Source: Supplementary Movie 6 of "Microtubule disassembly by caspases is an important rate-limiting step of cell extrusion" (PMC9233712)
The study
The authors film living Drosophila pupae to learn how dying cells are expelled from the notum, a single-layer epithelium on the back of the thorax. They follow cell shape, adhesion and cytoskeleton markers while caspases, which drive apoptosis, are active or blocked.

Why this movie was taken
It is part of a search for what sets off extrusion, here looking at the size of the whole cell. Clones express optoDronc, a blue-light-activated Drosophila Caspase9 used to trigger extrusion, together with GFP; pupae are about 16 h after pupal formation. The movie is a 3D rendering of one such cell: top view on the left, lateral view on the right. Green is cytoplasmic GFP, filling the cell; red is E-cad-tdTomato, marking cell-cell junctions on the apical side of the epithelium. The printed clock runs from 00:00 to 24:00 min:s over 13 frames, so about 2 min per frame if evenly spaced. Scale bar 5 µm.

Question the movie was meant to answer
How do the shape and volume of the cell behave during extrusion, and does the volume change or not?

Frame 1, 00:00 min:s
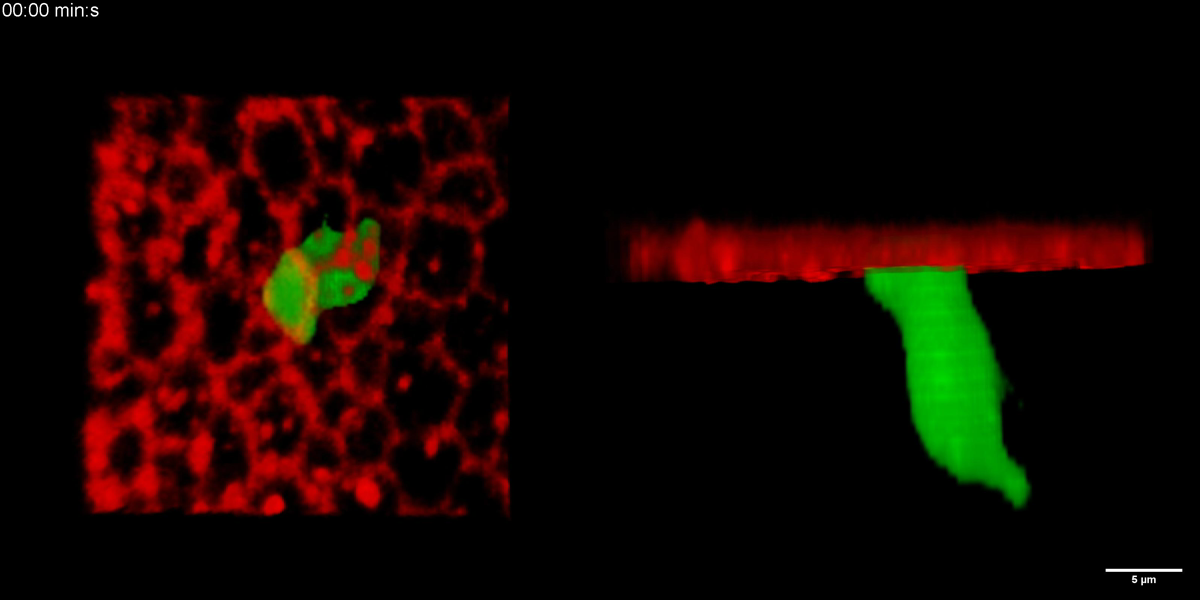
The notum is a single sheet of tall epithelial cells, each held to its neighbours by an apical belt of E-cadherin junctions that anchors the contractile actomyosin cortex. E-cad-tdTomato outlines this polygonal network, while cytoplasmic GFP fills one clone cell and so reports its whole body. This cell carries optoDronc: blue light clusters the caspase-9, which should activate the effector caspases and commit the cell to extrusion. In this tissue, a dying cell normally shrinks its apical face while neighbours close over it, and it leaves basally.

The experiment asks whether the cell is expelled because it loses volume, as in classical apoptotic shrinkage, or whether it keeps its volume and moves its contents basally as the apex closes. Apical area alone cannot distinguish these, hence the lateral view.

At the start the cell is still fully integrated. Its apex meets the junction plane with a broad face, about 6.5 µm across in side view, and its GFP body reaches roughly 16 µm below, leaning and tapering to a narrow basal foot. The two views are drawn at slightly different scales, so changes are more reliable than absolute sizes. The lean explains why the deeper body appears beside the apex from above. The body is continuous, with no fragmentation or blebbing, so any caspase activity has not yet visibly remodelled it; in the notum, DNA compaction and apoptosis follow extrusion rather than precede it [PMC13687027].

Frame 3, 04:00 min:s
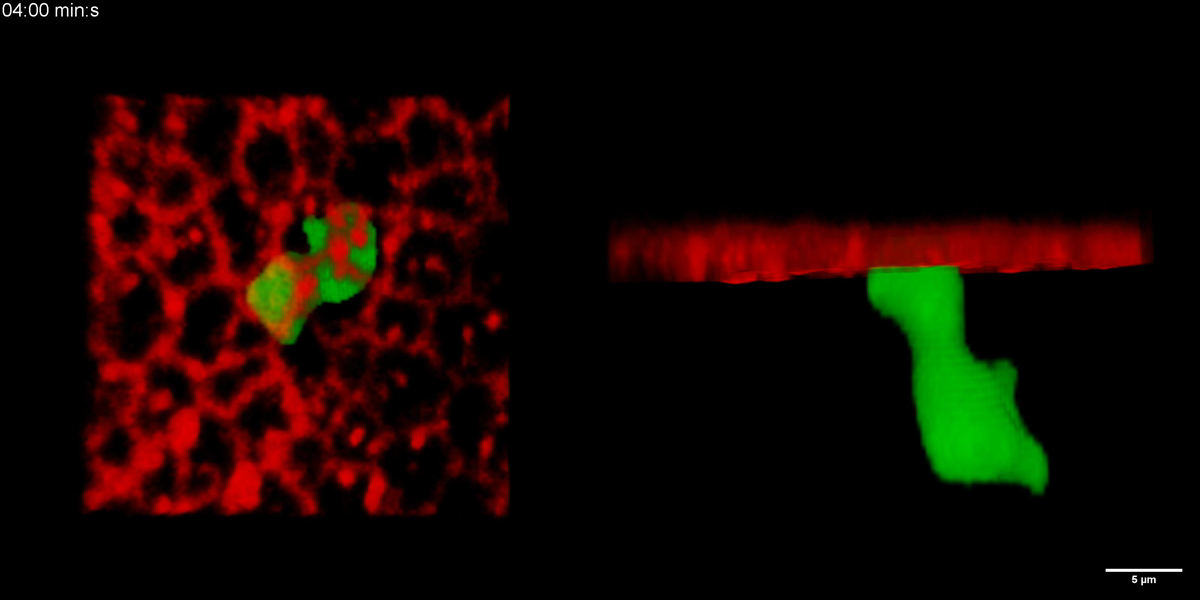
The cell is redistributing its cytoplasm basally while its apex has only begun to narrow. Within the first 2 min a neck forms just below the junctions and persists: the waist thins in side view from about 5 to 3.7 µm, then to about 3.5 µm, while the deeper GFP-filled body broadens and puts out a lateral shoulder. The basal end becomes blunter and reaches slightly less deep, so the cell is bulging rather than lengthening.

The apex stays within the E-cad network and narrows by only about a tenth, from 6.6 to just under 6 µm in side view. That could be the start of constriction, but it is much smaller than the change in the neck. Thinning above with swelling below fits volume being moved rather than lost, and the whole side profile does not shrink, but silhouettes cannot measure volume.

Cortical contraction around the neck or squeezing by neighbours could drive this; so could basal movement of the nucleus, and neither myosin nor nuclei are labelled. Ordinary shape fluctuation also remains possible this early. The body is still one piece, without apoptotic fragmentation.

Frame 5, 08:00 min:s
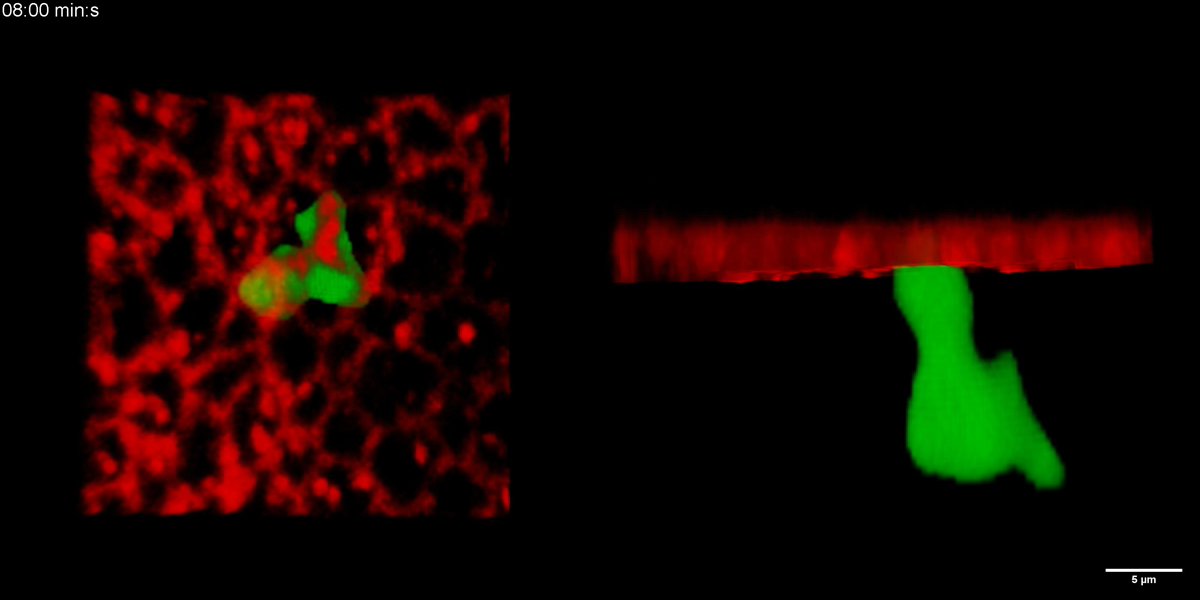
The cell is now clearly constricting its apex, with its cytoplasm still held in a swollen basal body. The apex narrows slightly to about 5.6 µm in side view by 06:00, then more sharply to about 4.5 µm by 08:00. From above it does this mainly by shortening its long axis: the face loses an elongated corner and becomes rounder. The neck stays between about 3 and 3.5 µm, so the apex is narrowing toward the neck's width. The step after 06:00 could partly reflect a change in outline, so later narrowing must confirm its pace.

Below, the body becomes broader on one side while a basal foot persists. The lateral shoulder smooths out at 06:00 and returns at 08:00, so it is probably a fluctuating protrusion rather than steady growth.

Total depth stays near 15 µm, the side profile is no smaller than before and the body is unfragmented. A smaller apex without overall shrinkage favours redistribution. Contraction of apical actomyosin or pressure from neighbours could narrow it. So could loss of stiffness, since in this tissue caspases disassemble microtubules, which makes cells more deformable and helps start extrusion [PMC13687027]. None of these is labelled here, and volume itself is unmeasured.

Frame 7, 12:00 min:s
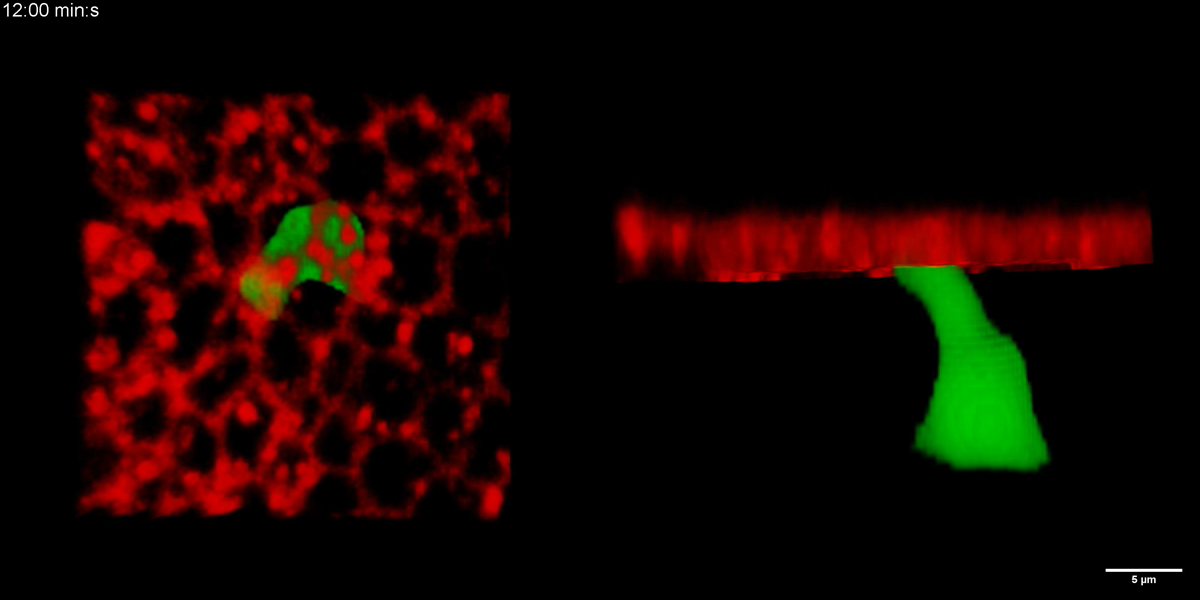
The cell first spreads its base to its widest, then pulls it in, while its apex hardly narrows. At 10:00 the basal body flares to about 10.5 µm in side view, with a shoulder on one side and a pointed foot below; by 12:00 it has drawn in to about 8.5 µm with a broad, blunt base. This probably reflects remodelling of basal protrusions and adhesions, which are unlabelled. From above, the apical face shrinks modestly, and its side-view width holds near 4.5 µm, so closure is gradual. The face still reaches the E-cad plane, so the cell has not detached.

The neck, not thinning steadily, widens to about 4 µm at 10:00 and by 12:00 is a slanted stalk just over 3 µm thick.

Depth falls from about 14.5 to 13.5 µm, and the side profile drops by nearly a fifth after 10:00. From above, the forked basal lobes of 10:00 fill out into a thicker mass by 12:00. The side view looks across this thickening, so it cannot show it, and the bulk may have moved into that direction rather than been lost. Modest volume loss remains possible. The body shows no fragmentation.

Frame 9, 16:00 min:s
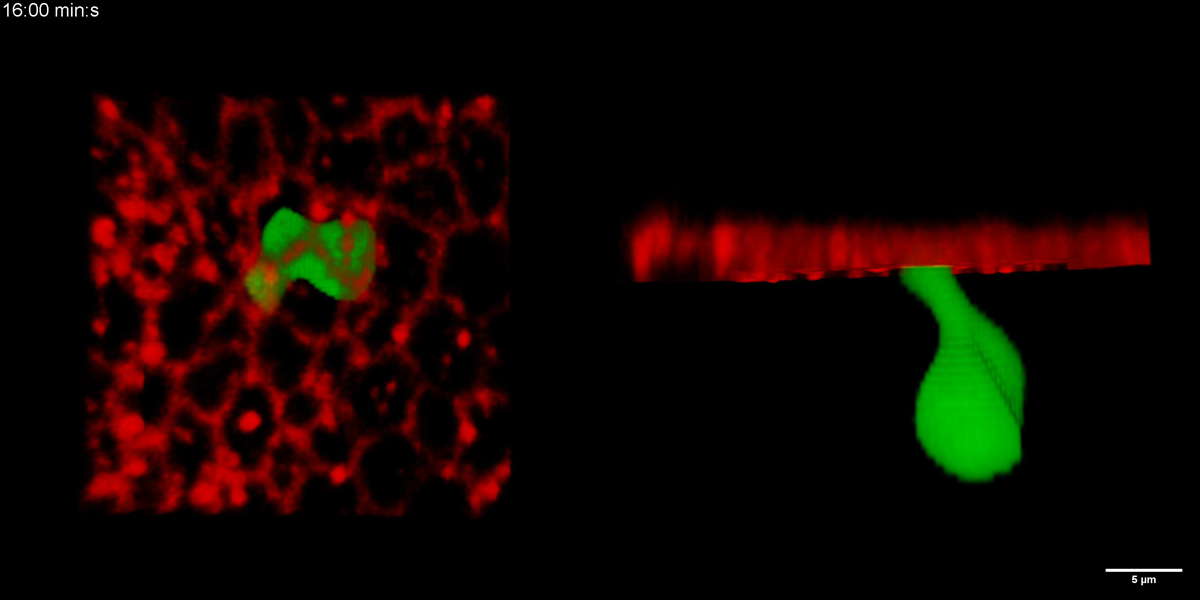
The cell is pulling in its basal edges and rounding up below the sheet while its apex closes further. By 14:00 the flared basal corners have retracted, narrowing the body from about 8.5 to 7 µm. By 16:00 the base has become a smooth drop and reaches deeper again, from about 13 to 14 µm. This probably reflects release of basal adhesions and cortical tension, though neither is labelled.

The apex narrows steadily from about 4.5 to just over 3 µm in side view and is also smaller from above. The neck thins to a little over 2 µm, but the cell still reaches the E-cad plane.

From above the body has two lobes with a notch between them, and at 16:00 the side view shows one lobe passing behind the other: the body is folding or being indented, perhaps by neighbours.

The side profile falls again to its smallest at 14:00, about 30% below 10:00, then partly recovers by 16:00. From above the cell does not shrink and instead grows thicker across the side view's line of sight. A drop that partly reverses within 2 min, alongside thickening in the other direction, is better explained by reshaping than by steady shrinkage. Redistribution remains favoured, with no fragmentation, but modest volume change cannot be excluded.

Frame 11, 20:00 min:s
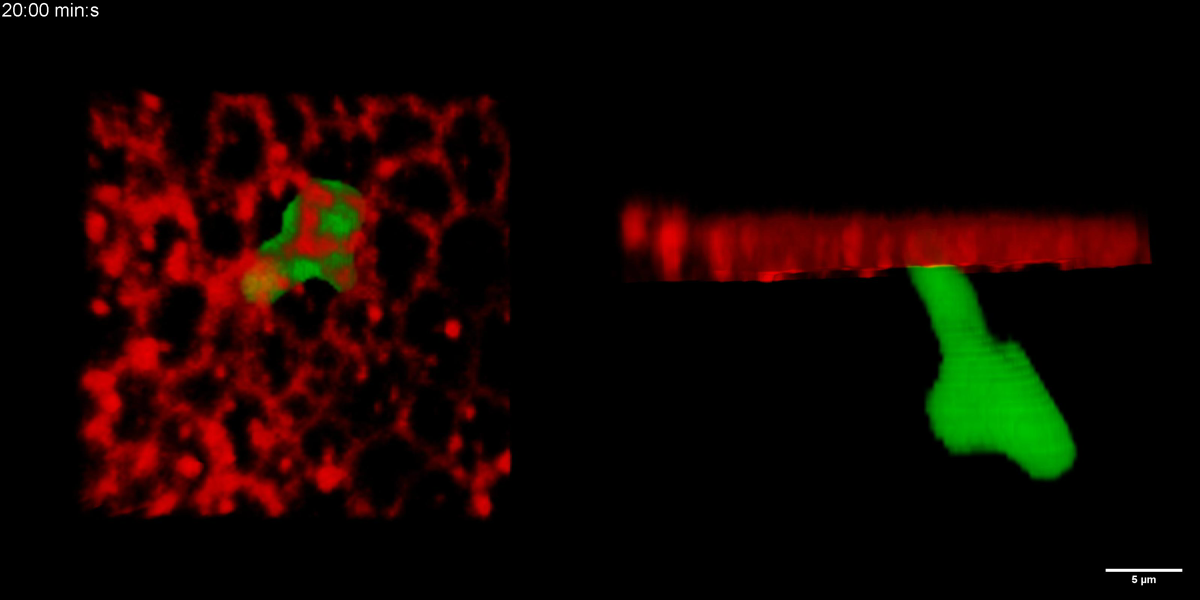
The cell is still shifting its bulk below the sheet, now mostly by reshaping its basal body rather than by further closing its apex. The apex holds at about 3.3 µm in side view and changes little from above, still meeting the E-cad plane, so constriction has paused or slowed and the cell remains attached.

The narrow stalk lengthens as the body's upper shoulder drops away from the junctions, but it also thickens again from a little over 2 to nearly 3 µm, so the neck was not thinning steadily. Below, the drop-shaped base grows a corner by 18:00 that becomes a blunt lobe by 20:00, pointing away from the apex. The rounding at 16:00 was therefore transient, which weakens any inference of lasting basal release.

The lobe could be cytoplasm pushed into a gap between neighbours or an active protrusion; neither pressure nor actin is reported. Notum epithelial cells normally carry dynamic actin-based basal protrusions [PMC4958321], so it need not be part of extrusion. The body broadens in side view from about 7 to 9 µm as it thins in the other direction, with depth near 14 µm, which fits redistribution, although modest volume loss could be hidden. The body remains unfragmented.

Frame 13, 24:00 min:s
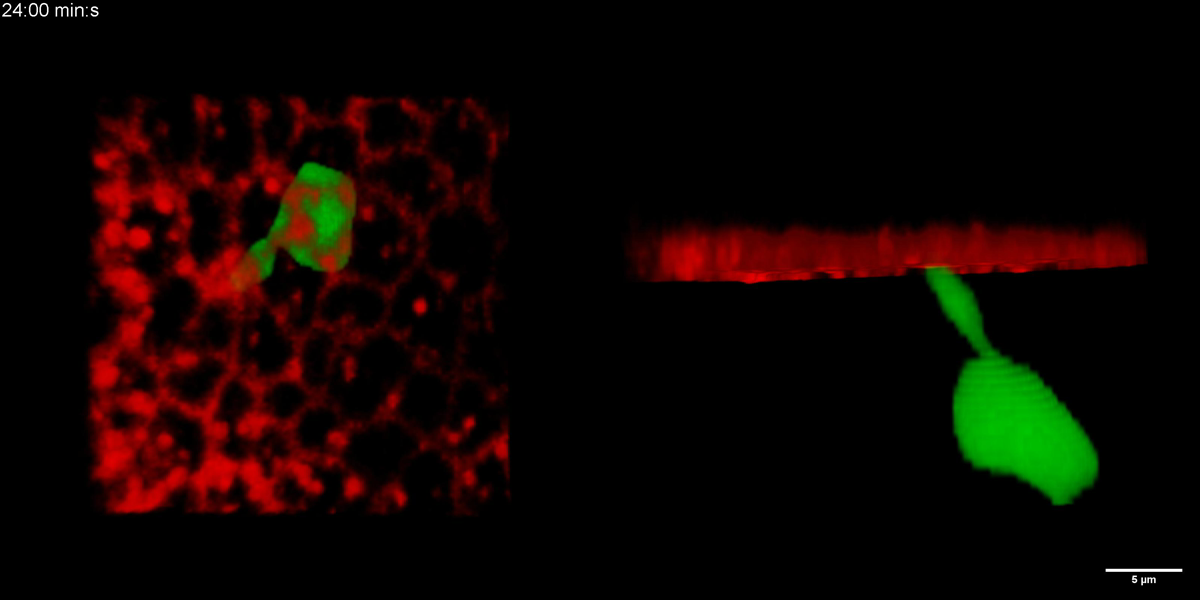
The cell is entering the late phase of extrusion: its apex resumes closing and almost all its cytoplasm now lies in a basal body. In side view the apex narrows in two similar steps, from about 3.3 to 2.5 µm at 22:00 and to about 1.7 µm at 24:00. GFP within the junction band itself falls to a small trace, so the apical cap is emptying or leaving that plane. By 24:00 the tightest point is no longer the apex but the junction of stalk and body, thinned from nearly 3 to under 1 µm and also visible from above; the stalk between these two narrow points is wider, about 2 µm. Its tip still touches the E-cad plane, so detachment is not yet seen.

The basal lobe merges into a smooth drop by 22:00, so it was transient. The body then sinks and ends in a short basal point, taking depth from about 14 to 15.5 µm. Neighbours may squeeze the stalk as they close in, alongside the cell's own actomyosin, and microtubule loss could ease this collapse; none is labelled.

The body keeps its side profile while the stalk empties, which argues against marked shrinkage driving extrusion. But both whole-cell silhouettes end slightly smaller, by about a tenth since 20:00, so a modest late loss cannot be excluded. Lack of fragmentation does not bear on volume.

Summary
The notum cell is anchored to its neighbours by an apical E-cadherin belt, and optoDronc is used to commit it to apoptosis. The cell leaves basally by closing its apex while its cytoplasm collects below the sheet. At 00:00 it is a leaning column with an apex about 6.5 µm wide in side view. By 04:00 a neck has formed under the junctions and the deeper body has swollen, while the apex has narrowed by only about a tenth. The apex reaches about 4.5 µm by 08:00, holds until 12:00, narrows to about 3.3 µm by 16:00, pauses until 20:00, then closes to about 1.7 µm. Meanwhile the basal foot and lobes come and go, the body flares widest at 10:00 and is drawn in by 14:00, and it ends as a large drop on a stalk under 1 µm thick at its narrowest. The stalk still touches the E-cad plane at 24:00, but little GFP remains within it; detachment is not seen. The 24 min course fits the 20–30 min that extrusion takes on average in this tissue [PMC10323232]. Contractile actomyosin, squeezing neighbours and microtubule loss could all contribute; caspases are known to disassemble microtubules here, which promotes deformability and the start of extrusion [PMC13687027]. None is labelled or tested in this movie.

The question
The movie answers the shape question clearly and the volume question only partly. The cell changes from a column to a basal drop on a thin stalk, as frames 00:00, 08:00, 10:00, 16:00, 20:00 and 24:00 show. The strongest evidence concerns onset: over the first 10 min the apex narrows from about 6.6 to 4.7 µm while the side profile does not shrink. This argues against marked volume loss as the trigger. The smaller side profile, lowest at 14:00, partly recovers by 16:00 and coincides with thickening along the hidden direction, so it is better read as reshaping. Over the whole movie the apex narrows about fourfold in side view, while the side profile ends less than a fifth smaller and the overhead outline less than a tenth smaller. Roughly constant volume is favoured, but silhouettes from two directions cannot exclude a modest late loss, and absolute sizes are uncertain because the two views are magnified differently. Segmented volumes over time, from several cells and controls, are needed.

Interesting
First, the neck thins by about a quarter in the first 2 min, when the apex has narrowed by only a few per cent. Lateral cortex contraction or basal nuclear movement may therefore lead junctional constriction. I am moderately sure that the neck changes more at first in this one cell, less that it starts first; imaging myosin and nuclei, with local laser cuts at the neck, would test it. In another movie of this study, of a natural extrusion, a Rho-localisation reporter brightens at the closing site only in the last third of the movie, which makes a Rho-driven apical ring less likely as the starter.

Second, the tightest point ends at the stalk–body junction, away from the E-cad belt. Neighbours may be closing beneath the apex, or the cell may form its own contractile ring; in cultured MDCK cells, neighbours' basal lamellipodia seal beneath a dying cell before the apico-lateral area closes [PMC7810754], although there the cell leaves apically. The position is clear but rests on the last frame, and the cause is a guess; separate actin or myosin labels in the cell and its neighbours, plus inhibition in each, would distinguish these.

Third, basal lobes repeatedly grow and retract while the body shifts sideways. This could be active protrusion, or cytoplasm pushed into gaps between neighbours. The changes are clear, but notum cells normally carry dynamic basal protrusions [PMC4958321], so ordinary motility could explain them; basal actin and integrin imaging against unactivated cells would test this.

